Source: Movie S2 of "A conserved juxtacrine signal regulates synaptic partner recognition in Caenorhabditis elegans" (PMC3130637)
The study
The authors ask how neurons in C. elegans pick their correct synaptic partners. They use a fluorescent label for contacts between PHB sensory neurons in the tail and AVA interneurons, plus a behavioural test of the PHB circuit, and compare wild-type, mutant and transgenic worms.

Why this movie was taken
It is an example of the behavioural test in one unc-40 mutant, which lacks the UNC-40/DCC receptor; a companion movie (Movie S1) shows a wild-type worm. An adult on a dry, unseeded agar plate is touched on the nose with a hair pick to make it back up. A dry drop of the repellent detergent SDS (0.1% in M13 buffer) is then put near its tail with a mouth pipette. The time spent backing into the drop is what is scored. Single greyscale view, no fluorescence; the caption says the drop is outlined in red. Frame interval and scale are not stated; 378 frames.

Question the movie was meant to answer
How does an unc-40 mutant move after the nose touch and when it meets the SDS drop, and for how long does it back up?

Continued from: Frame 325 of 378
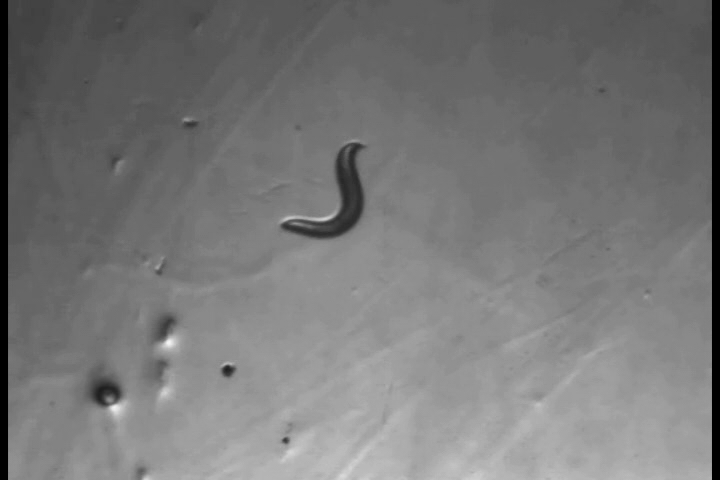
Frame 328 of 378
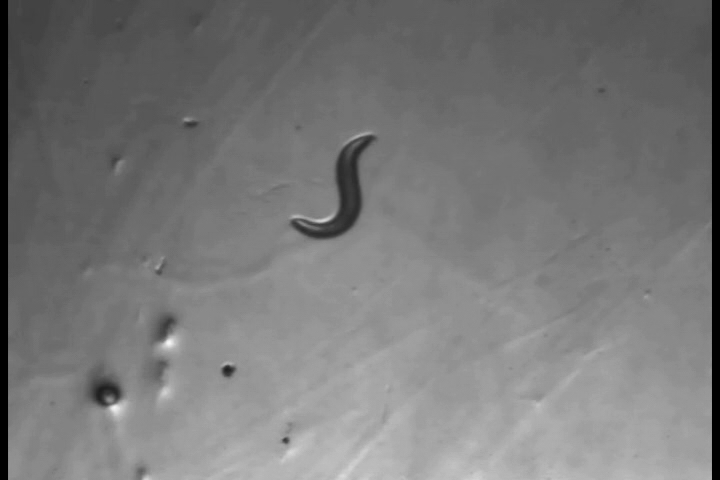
The mutant keeps backing and briefly accelerates. The tail tip advances by about 8% of a body length in only three frames, partly because its hook opens, but the nose also withdraws by about 6%, so the body as a whole is travelling. The first step is the largest, but uneven frame timing may exaggerate it, so no pause can be read from the smaller ones.

The tail hook unfolds into a broader bend while the deep bend nearer the head stays almost fixed on the agar, leaving less body in front of it as the head slides back. This supports the new tail-to-head wave inferred earlier, with AVA still probably driving A-type motor neurons in alternation.

The mutant's backing motor output is therefore still strong late in this long reversal, and muscle fatigue is unlikely. No forward wave appears, but with PHB's exposure still uncertain here, this adds nothing firm about its brake.

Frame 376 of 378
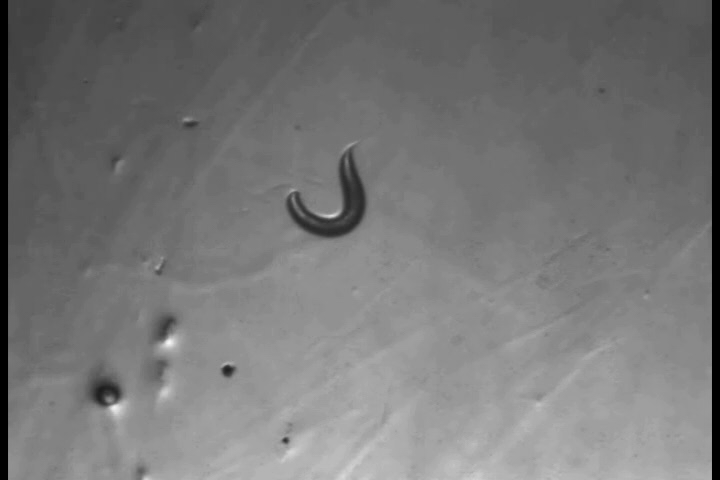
The mutant finally stops backing and crawls forward, so its reversal can end without UNC-40. The tail first pushes on by roughly a tenth of a body length, then stalls near frames 336–344 as the nose hooks sideways. After that the tail tip withdraws and the nose advances by about a quarter of a body length. The deep bend behind the head stays nearly fixed on the agar as the body slides forward through it, so it passes tailward. Drive has probably shifted from AVA and A-type motor neurons to AVB/PVC and B-type ones.

The head curves off its old track into a U-shape, resembling the reorienting turns that often follow long reversals in wild-type worms (PMC3614513), though not a closed omega turn.

This late switch is weak evidence for a PHB brake: the tail left the outlined patch long before, so decaying AVA activity is more likely. Backing lasted about 230 frames, possibly prolonged by the hair's second approach, against about 50 in the wild-type companion movie if the frame intervals match. That persistence fits weak PHB-to-AVA signalling, but one animal cannot exclude poor SDS sensing or other unc-40 defects.

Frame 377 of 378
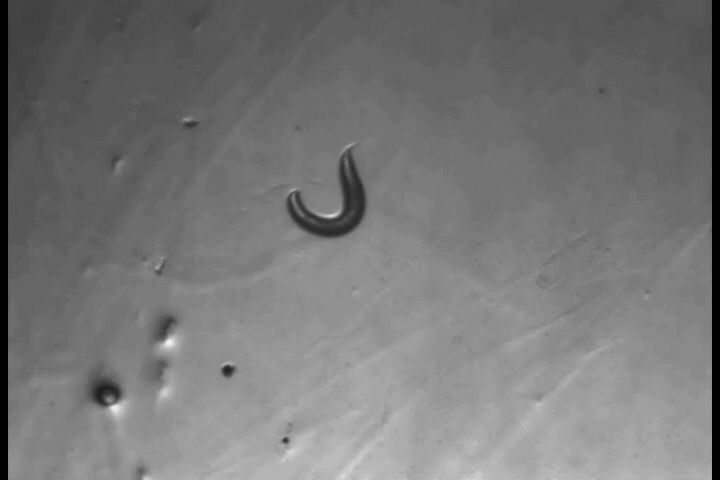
The mutant's behaviour does not visibly change over this single frame. The U-shaped bend stays in place on the agar and the nose holds its position, while the fine tail tip draws toward the head by only about 1 to 2% of body length. That small step runs in the same direction as the recent forward crawl and opposite to backing, so it is compatible with AVB/PVC and B-type motor neurons keeping control, but it is too small to show a new head-to-tail wave or to rule out a brief pause.

AVA-driven backing does not visibly resume, so the reversal probably has ended rather than merely lulled, as it did earlier. The head has not closed onto the body, so the turn remains short of an omega turn. With the tail well outside the former SDS patch, this adds nothing about whether PHB can signal to AVA without UNC-40.

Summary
In wild-type worms, nose touch drives AVA command interneurons and A-type motor neurons, making the worm back up. PHB tail neurons, sensing SDS, shorten that retreat through synapses onto AVA and other interneurons. This *unc-40* mutant crawled forward to the hair (frames 1–45), steered its head aside beside it, and kept creeping forward as the hair lay across its head and SDS spread to its tail (92–99). It began to back soon after the hair lifted at 107, and by frame 133 its tail had just crossed the drop's outlined edge. The retreat continued slowly, nearly stalling at 160–166, then quickened as a blurred hair came up to the nose without certain contact (173–184). It went on without touch (232–258), until almost the whole body lay in the SDS patch. By frame 264 the tail had reached the far edge. Backing outlasted the drop, stalled near frames 336–344, and gave way to forward crawling and a U-shaped bend by 376–377. AVA-driven retreat therefore starts, persists and ends without UNC-40, while any PHB brake is weak, bypassed or poorly stimulated.

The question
After nose touch, this mutant backs into the SDS with coordinated bends and does not promptly stop or escape forward. Its tail is inside the outline and still backing from about frame 130 to 260, roughly 130 frames, and backing as a whole lasts about 230 frames (110–338). In the wild-type companion movie the worm backs into its drop for only about 12 frames before withdrawing, although its patch also looks soaked in, and its whole reversal lasts about 50. If the frame intervals match, this mutant backs into SDS roughly ten times longer. In other work, wild-type worms stop in SDS after about a third of the time, over one second, that they back into buffer (PMC5942785). The movie answers the question well in frames but not in seconds, and the hair's second approach near 173 may have prolonged the reversal. The persistence fits weak PHB-to-AVA signalling, but one worm without a buffer-drop control cannot locate the defect.

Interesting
1. Backing quickened without touch (241–252), then slowed as the nose reached the patch edge (252–258). Head neurons such as ASH are thought to oppose the phasmid neurons (PMC5307315), but the timing makes ASH sensing SDS at the patch edge an unlikely cause; the stroke rhythm probably varied. The change of pace is fairly certain, its cause is not. Confining SDS to the tail, or silencing ASH, while imaging AVA calcium would test this.

2. SDS reached the tail edge before backing began (92–99), with no visible forward escape. PHB may have sensed it poorly, adapted early, or not yet been exposed. I have low confidence in any of these. In earlier work UNC-40 acts in PHB to receive netrin from AVA (PMC5942785), which favours a faulty connection, and PHA/PHB calcium rises in wild-type worms given SDS (PMC5307315). PHB calcium imaging with timed SDS pulses in *unc-40* worms would separate sensing from transmission.

3. The long reversal ended in forward crawling with a deep U-shaped bend (376–377). The wild-type worm also bent its head deeply after its shorter reversal, so coupling between reversals and reorienting turns may survive without UNC-40. Confidence is moderate for the bend, low for the coupling. Tracking many worms for turn angle against reversal length would test it.

